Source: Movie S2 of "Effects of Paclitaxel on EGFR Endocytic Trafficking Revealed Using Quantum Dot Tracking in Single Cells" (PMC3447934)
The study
The authors label EGF receptors on living human lung carcinoma A549 cells with biotin-EGF and streptavidin quantum dots (QDs, 655 nm), let the cells take them up, and track them to test what the microtubule-stabilising drug paclitaxel does to receptor trafficking.

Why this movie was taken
It is the untreated control for a matching film of paclitaxel-treated cells. Cells were labelled in the cold and warmed to 37°C to start uptake; the paper sets t = 0 at 5 min after uptake began. White spots are EGF-QD fluorescence (a spot may hold one or more QDs), overlaid on a grey DIC image of the cell. DIC was taken only before and after fluorescence runs, so the grey background may not follow the cell in real time. Single panel, one focal plane, epifluorescence. The printed clock (min:sec) runs 00:00 to 59:30, about 30 s per frame in this file, although the caption gives a 1 s acquisition interval. The white scale bar is probably 10 µm.

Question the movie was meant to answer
How do the position, movement and appearance of EGF-QD spots in an untreated cell change, if at all, over an hour?

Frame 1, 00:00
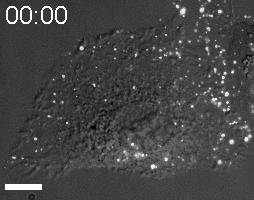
This A549 lung carcinoma cell is at the start of sorting a pulse of activated EGF receptors. EGF binding makes the receptors dimerise and signal. In other work, they then enter mainly through clathrin-coated pits into early endosomes beneath the membrane. From there, receptors either recycle to the surface or stay in endosomes that dynein pulls along microtubules toward the cell centre, where they fuse, mature and deliver cargo to lysosomes. Kinesins pull the other way, so individual endosomes often move back and forth. Because this traffic depends on dynamic, well-organised microtubules, the untreated cell sets the baseline for judging paclitaxel.

About five minutes into uptake, the EGF-QD cargo is still mostly peripheral. Single spots dot the thin, spread margin, and many more crowd the side of the cell facing its neighbour, where the boundary between the two is unclear. The smooth oval that is probably the nucleus, and the granular cytoplasm around it, hold few spots, apart from a bright group between the nucleus and the nearest cell edge. Brighter spots probably carry several QDs, in receptor clusters or shared endosomes. One focal plane cannot separate surface-bound receptors from those just internalised, so both are probably present.

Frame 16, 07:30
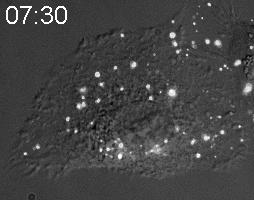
The cell is now gathering its receptor cargo into fewer, larger endosomes and drawing it inward. By about 04:00 most spots have left the thin outer margin for an arc several micrometres closer to the nucleus, and the few in the far tip lag behind. This net drift of roughly a micrometre per minute is far slower than a single dynein run, as expected if short runs alternate with pauses and reversals.

Many small spots have given way to fewer bright ones, most clearly toward the neighbour. Early endosomes are probably fusing as they meet: two large spots beside the nucleus at 06:00 are one brighter spot by 07:30, although close docking would look the same. Recycling, QD blinking or loss of focus could also remove faint spots.

The crowd near the neighbour has thinned and parted, some cargo collecting toward this nucleus and some near the neighbour's granular region, so it probably belonged to both cells.

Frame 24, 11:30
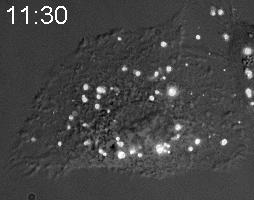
The untreated cell keeps moving receptor cargo inward while consolidating it into larger endosomal carriers, now mostly in an incomplete ring around the nucleus. In the group between the nucleus and the nearest edge, many small spots become a few compact, bright ones by 11:30. The diffuse patch beside them is a bright body again by 08:30, much as at 06:30, so it had probably only left focus or loosened briefly. Of three spots in a row at the boundary with the neighbour, the lower two appear as one from 09:30, and this one then moves toward the nucleus. Homotypic fusion is probably responsible, but tight clustering would look similar.

Transport is uneven. The leading endosome in the far tip travels about four times as far before 09:30 as in the two minutes after, and the one behind it advances, then stalls. The brightest endosome beside the nucleus barely shifts, so it is perhaps tethered or its motors are balanced. Endosomes above the nucleus form short chains around 10:00, probably on shared microtubules. Cargo has not converged on one centre, and the marker cannot show whether it has reached lysosomes.

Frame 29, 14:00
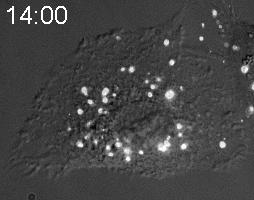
The cell has now nearly cleared its far tip: the lagging endosome advances mainly between 11:30 and 13:00 and meets the one ahead. By 13:30 the two look like one bright spot, which has moved further inward by 14:00, so its earlier slowing was probably a pause between motor-driven runs. Away from the tip, movement is mostly short and local. The brightest endosome beside the nucleus and a solitary one toward the neighbour hardly shift, suggesting balanced motors or tethering.

Meeting does not always mean fusing. Two endosomes above the nucleus close in and almost touch at 13:30, yet remain separate at 14:00. In the group nearest the cell edge, spots blend at 12:00 and 13:00 but are resolved again at 12:30 and 13:30. Some of the consolidation noted earlier was therefore probably docking or clustering, although brief swelling and dimming of spots suggests that focus also affects how well they separate. Cargo still lies around the nucleus without a single collecting point.

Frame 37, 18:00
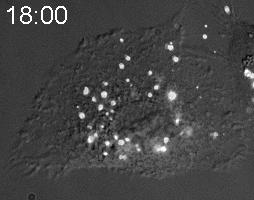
The cell is now mostly redistributing endosomes around the nucleus rather than drawing them further in, and repeated contacts are not clearly reducing their number. The pair above the nucleus looks like one body from 14:30, elongates by 16:00, resolves into two at 17:30 and separates by 18:00, with one partner now farther from the nucleus. Two endosomes on the nucleus's tip-facing side likewise blend at 16:30 and part by 18:00. Reversible docking, perhaps on a shared microtubule, explains both better than complete fusion, although fusion followed by fission is possible.

At 15:30 small endosomes form a curved row along the nuclear side facing the neighbour, probably following microtubules that bend around the nucleus; the row then breaks up. The solitary endosome near there, nearly still earlier, has now moved inward, so it was paused rather than permanently tethered. The brightest one beside the nucleus still holds its place. A nearby spot blurs into a haze by 18:00, probably by leaving focus rather than losing its EGF-QD cargo.

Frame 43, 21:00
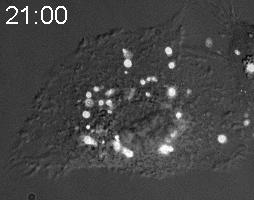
The cell keeps its receptor cargo in a ring around the nucleus, with endosomes still meeting and parting within it. On the tip-facing side, two endosomes form one elongated body at 19:00 but are resolved again by 20:00, supporting reversible docking over fusion. The pair above the nucleus closes in again, then shifts from stacked to side by side by 20:30, so its partners are still moving separately.

A short row of endosomes takes shape above the nucleus from 19:30 and persists to 21:00, perhaps held along a shared microtubule. Two outlying endosomes near the boundary with the neighbour drift slowly inward, while the brightest endosome beside the nucleus barely moves.

Near the closest cell edge, discrete endosomes become two large elongated bodies between 20:30 and 21:00. Clustering or fusion is possible, but isolated spots enlarge and one turns ring-like in the same frame, so a focus shift probably exaggerates this apparent consolidation.

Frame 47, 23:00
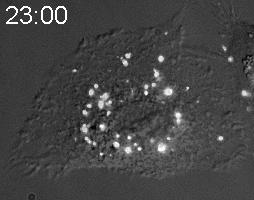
The cell is moving endosomes both ways along what is probably a shared microtubule between the boundary with its neighbour and the nucleus. By 22:00 the short row above the nucleus has stretched into a line pointing at the lower of the two outlying endosomes. The row's outermost member moves outward while that outlier moves inward, its main step coming between 22:00 and 22:30, when the two become one bright body. Kinesin and dynein, respectively, would explain this; docking or fusion could explain the meeting. The upper outlier also steps inward after 22:00.

Near the closest cell edge, the two elongated bodies resolve into several endosomes from 21:30, so the apparent consolidation at 21:00 was mostly focus or crowding rather than fusion.

On the tip-facing side, three endosomes gather at 22:30 and partly separate by 23:00, again suggesting reversible docking. Two more line up closely on the neighbour-facing side of the nucleus. The brightest endosome still holds its place, and the ring persists.

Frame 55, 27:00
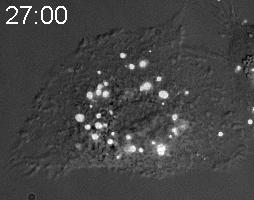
The cell's ring of receptor cargo still rearranges mainly by reversible endosome contacts, and its most stationary endosome now begins to move. The brightest one beside the nucleus, nearly still for about 15 minutes, creeps some 1.5 µm along the nuclear edge by 27:00, so it had probably been held in a long pause rather than permanently tethered. It touches an endosome above the nucleus at 25:00, and the two have drawn apart by 27:00. On the tip-facing side, several endosomes gather into a large, hazy body from 24:30 to 26:30, yet separate ones reappear by 27:00, while the close pair on the neighbour-facing side also opens out. Transient clustering or docking explains this better than lasting fusion, although fission and focus changes remain possible.

Transport is still bidirectional. One endosome above the nucleus makes most of its move toward the pair there after 25:30, passing around rather than toward the nucleus. On the tip-facing side, two others meet farther from the nucleus by 26:30 and look like one larger body at 27:00, probably after kinesin-driven outward movement. The bright cluster below the nucleus stays put but becomes lobed from 24:30, perhaps with a docked partner. In the neighbour, an endosome edges toward the granular region, consistent with that cell collecting its own cargo.

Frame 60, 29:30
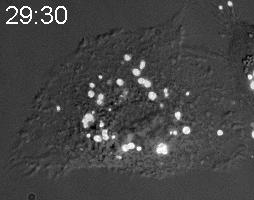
The cell keeps redistributing receptor cargo in both directions around the nucleus, and one endosome now leaves the ring. Between 28:30 and 29:30 it moves about 4 µm from the tip-facing side out toward the thin margin, in similar steps, as expected for kinesin-driven transport; a recycling carrier is possible, but its fate is not visible. Behind it, other endosomes gather into a lobed cluster whose parts remain distinguishable, favouring docking over complete fusion.

Above the nucleus, two endosomes touch at 28:00 and separate by 28:30, while another steps inward to meet a large body by 29:30. Together they form a chain leading to the nucleus, probably along shared microtubules. At its nuclear end, the large endosome that had held its place beside the nucleus elongates at 27:30, then runs about 2.5 µm along the nuclear edge between 28:00 and 29:00, leaving two small bodies behind. Its long pause has therefore ended in a directed move, and undocking or fission could explain what it leaves.

Facing the neighbour, haze gives way to a compact spot by 28:30, supporting focus rather than cargo loss as the cause of such blurring. The bright cluster below the nucleus stays put and is clearly multilobed.

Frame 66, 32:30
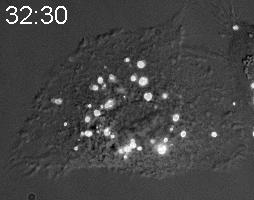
The outward carrier has now reversed, showing that its departure from the ring was not a committed trip to the surface. It moves farther out until 30:30, stalls there, then drifts back inward by 32:30, as expected if kinesin and dynein alternate on the same endosome. The lobed cluster behind it breaks up into separate endosomes between 30:30 and 31:30, strengthening the case for docking. A few small carriers now sit outside the ring on that side.

Above the nucleus, the touching pair becomes one large body at 30:30 and still looks single at 32:30, making it a better candidate for fusion. The two endosomes above it also blend at 31:00, but part again by 31:30.

Two small endosomes move up to the stationary bright cluster below the nucleus by 31:00, perhaps docking there. At the neighbour's thin projections, labelled cargo moves toward its body; EGF receptors travel inward along filopodia in other cells, but surface and internal cargo cannot be distinguished here.

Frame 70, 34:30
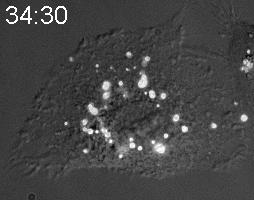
The outward carrier has now completed a round trip back to the ring, so it was shuttling rather than delivering cargo to the surface. Its main inward step comes by 33:00, and after a slower stretch it meets an endosome on the tip-facing side, forming an elongated body by 34:30. A dynein-dominated return would explain this.

Above the nucleus, an endosome also switches partners: it closes on the one farther out at 33:00, then joins the large body nearer the nucleus by 34:30 while its former partner moves outward. The large body already looks elongated at 33:30, which weakens my suggestion of complete fusion, although it has not separated. Nearby, three endosomes gather at 33:00 and look like one by 33:30, so fusion or tight docking is possible.

The ring and the brightest cluster persist. In the neighbour, several spots appear together at its granular region by 34:30, through inward transport, focus or both.

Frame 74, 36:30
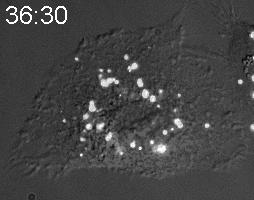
The cell lines up endosomes on what is probably a shared microtubule above the nucleus. By 35:30 the large body there is again two: a smaller endosome, probably the one that joined at 34:30, and a body that keeps most of its earlier brightness. The newcomer had therefore probably only docked, while the body formed at 30:30 stays single and remains the better candidate for fusion. The former partner that had moved outward seems to reverse after 35:00, and by 36:00 four endosomes form a nearly straight chain leading to the nucleus. The chain opens at 36:30 as the middle two move inward and the outermost stays behind, so they are not moving as one unit.

On the tip-facing side, the returned carrier and its partner part at 35:00 and touch again by 36:30. Higher up, several endosomes blend at 36:00 but are lobed again at 36:30, another reversible cluster. Two endosomes facing the neighbour close in and touch by 36:00, when the outlier beyond them also steps inward.

The neighbour's granular region is nearly free of spots by 35:30, so its accumulation was transient, through dispersal or focus.

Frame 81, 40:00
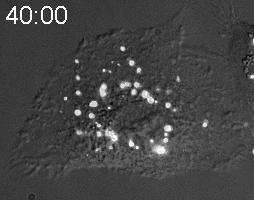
The cell keeps its ring of receptor cargo but reshuffles it, with endosomes moving both along and away from the nucleus. Facing the neighbour, the touching pair parts between 38:00 and 39:30: one moves along the nuclear edge in each direction. The lower one joins two small endosomes in a short row leading toward the stationary bright cluster by 40:00. Dynein and kinesin, perhaps on microtubules curving around the nucleus, could explain these opposite moves; the split again favours docking over fusion.

Above the nucleus, the chain's inner two endosomes touch by 39:00 but remain two lobes, while the outermost shifts outward. The cluster on the tip-facing side sheds one endosome by 37:00, which has moved toward this chain by 40:00, so it exchanges members rather than only growing. Farther out, several endosomes form a loose line by 40:00, at least one having moved outward since 39:30; this may be a shared track or chance. No single collecting point has formed.

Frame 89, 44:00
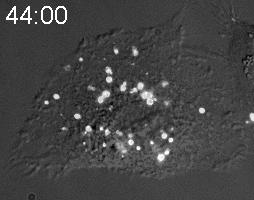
The cell now breaks up its most persistent endosome cluster, below the nucleus. Small endosomes join or press against it from 40:30, and it stays bright and lobed until 42:30. By 43:30 a smaller, compact body remains with separate endosomes beside it, supporting a held group rather than one large fused endosome. Some of these come from the body on the nuclear side facing the neighbour, which splits into three by 43:00 as its members move toward this group, so that stretch of the ring begins to empty. Loss of focus may add to the cluster's dimming, since the cluster nearby on the tip-facing side turns partly to haze as its members separate.

On the tip-facing side, two endosomes travel outward toward the thin margin through 44:00, probably driven by kinesin along neighbouring or shared microtubules. The large body nearer the nucleus splits into several endosomes by 41:30, again favouring docking.

Above the nucleus, one endosome moves outward to meet another at 40:30; both then return inward toward the chain, as expected if motors alternate. Farther out, two nearly touch at 41:30, then part. Cargo is therefore still mobile and partly spreading, with about eight endosomes now well outside the ring against about four in the middle of the hour.

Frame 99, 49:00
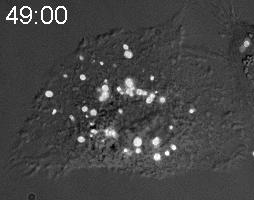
The cell keeps most of its nuclear ring of receptor cargo and continues to exchange endosomes within it, but the side facing the neighbour is now nearly empty. Above the nucleus, endosomes gather into a tight, lobed cluster by 45:30. It separates by 47:30, and by 49:00 several form a row along the nuclear edge, perhaps on a shared microtubule. As that cluster loosens, others nearby gather into a hazy body at 48:00 that is lobed again by 49:00, so reversible docking still explains most contacts.

Below the nucleus, an elongated body at 47:30 becomes compact by 48:00 and large and round by 49:00. Fusion is possible, but tight docking or focus could look the same.

Farther above the nucleus, a bright endosome moves outward by 45:00, holds until 47:30, then returns to meet a smaller one by 49:00, as expected if kinesin and dynein alternate. Near the thin tip-facing margin, the larger outward carrier creeps on, whereas the smaller seems to turn back after 48:00. The outlier toward the neighbour edges inward by nearly 4 µm.

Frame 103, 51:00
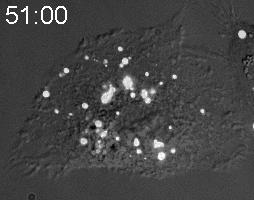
The cell sends some receptor cargo outward while the rest keeps regrouping around the nucleus. On the tip-facing side, one endosome just outside the ring moves steadily toward the thin margin after 49:30, about 4.5 µm in 90 s, reaching a smaller one by 51:00. Across the cell, the outlier toward the neighbour also turns outward and covers about 3 µm. Probable kinesin-driven runs explain both, though earlier round trips caution against calling this recycling.

Above the nucleus, the row breaks up by 50:00. Several members gather into a large, hazy body by 51:00, one stays closer to the nucleus, and others form a separate cluster facing the neighbour. The adjacent tip-facing cluster splits by 49:30, then its parts rejoin into an elongated body by 51:00, so grouping remains reversible. The contacting pair farther above also parts, its larger member moving inward.

Below the nucleus, the large round body becomes two-lobed at 50:00 and then pear-shaped, which weakens the case for complete fusion at 49:00; focus may contribute.

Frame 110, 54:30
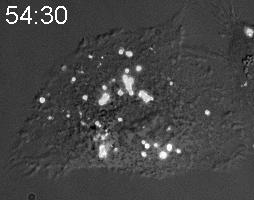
The cell now spreads crowded endosomes along the nucleus, then briefly lines some up outward from it. The hazy body above the nucleus resolves into several endosomes by 53:30, when they and their neighbours form an arc along the nuclear edge. By 54:00 a few extend outward, and at 54:30 they form a forked chain, perhaps along converging microtubules. The adjacent tip-facing body splits by 53:00 and rejoins by 54:00.

Below the nucleus, a lobed body on the side nearer the neighbour separates into two by 52:00, and the pear-shaped one gives two small endosomes by 54:30, further weakening fusion. Endosomes in the granular cytoplasm form a column by 53:30, partly because one moves in from the tip-facing side; its end nearest the cell edge then brightens as members crowd together.

Transport remains bidirectional. A small endosome leaves the group below the nucleus and runs about 3 µm toward the neighbour by 52:00. The larger member of the pair farther above reverses outward after 52:00, probably through kinesin. The outlier toward the neighbour also steps outward by 53:00, then stalls.

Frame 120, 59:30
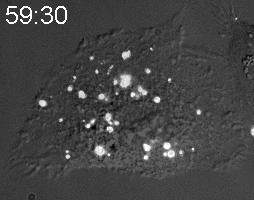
The untreated cell ends the hour with its receptor cargo still mobile around the nucleus. Above it, the forked chain breaks up by 55:30 and regroups into a large, hazy body by 57:00. The cluster facing the neighbour splits by 58:30, and one member moves along the nuclear edge by 59:30. Below the nucleus, two large endosomes look like one body from 56:00 to 58:00 but separate by 59:30, again favouring docking over fusion. Farther above, the pair touches by 55:30 and stays together as a lobed body.

Transport still runs both ways. From the group near the cell edge, an endosome leaves by 58:00 and moves toward the far tip in uneven steps, probably through kinesin, while the outlier toward the neighbour reverses inward after 57:30.

Over the hour, early inward clearance therefore gives way to a loose nuclear ring with bidirectional exchange. By the end the ring is open on the side facing the neighbour, and more endosomes lie outside it than in the middle of the hour, so cargo has neither stayed in a closed ring nor gathered at one collecting point. Its final fate, lysosomal or recycling, remains unresolved.

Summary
In this untreated A549 cell, EGF receptors labelled with EGF-QDs travel in carriers that are probably endosomes. In other work, dynein carries EGF-bearing endosomes to the region around the nucleus within about ten minutes (PMC7889693) and kinesins pull endosomes outward, while they mature toward lysosomes or recycle. At 00:00 many small spots dot the thin margin and crowd the side facing the neighbour. Most of the margin clears by about 04:00, at roughly 1.5 µm per minute, and the far tip by 14:00, while fewer, brighter bodies come to surround the nucleus.

From about 18:00 the cell mainly redistributes this cargo. Endosomes line up, touch and part, and most apparent fusions come apart again. The brightest endosome beside the nucleus, nearly still from 07:30, starts to move after 22:30 and runs along the nuclear edge by 29:00. One carrier leaves the ring at 28:30 and is back by 34:30. From about 40:00 cargo spreads outward again, and the bright, lobed cluster below the nucleus breaks up by 43:30. At 59:30 the ring is open toward the neighbour, with many outliers. Motor activity, microtubule tracks and organelle identity are inferred, since only EGF-QD is labelled.

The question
The movie answers the question partly. Position changes clearly: cargo moves from the periphery (00:00) to a loose ring around the nucleus (18:00 and 32:30). Spots more than 17 µm from the nuclear centre fall from about 26 to 2-4 by 14:00-18:00, then rise to about 12 by the end, as the ring empties on the side facing the neighbour from about 43:00. Movement changes from net inward drift to local, bidirectional shuttling with pauses, then partial outward spread. Appearance changes from many small spots to fewer, larger, brighter ones, mostly within 18 minutes, with later clusters forming and dissolving.

Fusion, surface versus internal receptors, and final fate stay unresolved. Frames 30 s apart miss fast runs, one focal plane hides depth, and the DIC may hide cell movement. It is one cell. In the matching film of one paclitaxel-treated cell, most spots still lie in an outer belt at 23:30, but one cell per condition cannot establish a drug effect.

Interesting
1. Endosome contacts are mostly reversible: the pair above the nucleus blends at 14:30 and parts by 18:00. This could mean docking, or fusion followed by fission. One body formed at 30:30 stays single for several minutes and may be a true fusion. I am fairly confident of the separations, less so of the mechanism. Two-colour QD pulses with fast 3D imaging would test for content mixing.

2. Cargo never gathers at one point, although EGF-QD endosomes collect beside the nucleus in HeLa cells over 60-120 min and also in A549 (PMC5546484). Microtubules may be anchored at several sites, or cargo may not yet have reached late compartments. I am confident of the pattern in this plane, not of the cause. Labelled microtubules, centrosome, EEA1 and LAMP1, imaged in 3D, would help.

3. Carriers move outward without a visible commitment to the surface: one returns to the ring by 34:30, while others sit near the margin at 44:00 and 59:30, and outliers multiply after 40:00. Motors may keep competing on maturing endosomes; runs alternating with confined oscillation are also seen with EGF-QD endosomes in HeLa (PMC5546484). I am fairly sure of the round trip and the late spread, unsure of their purpose. Acute kinesin-1 or dynein inhibition, with surface quenching to detect recycling, would test this.

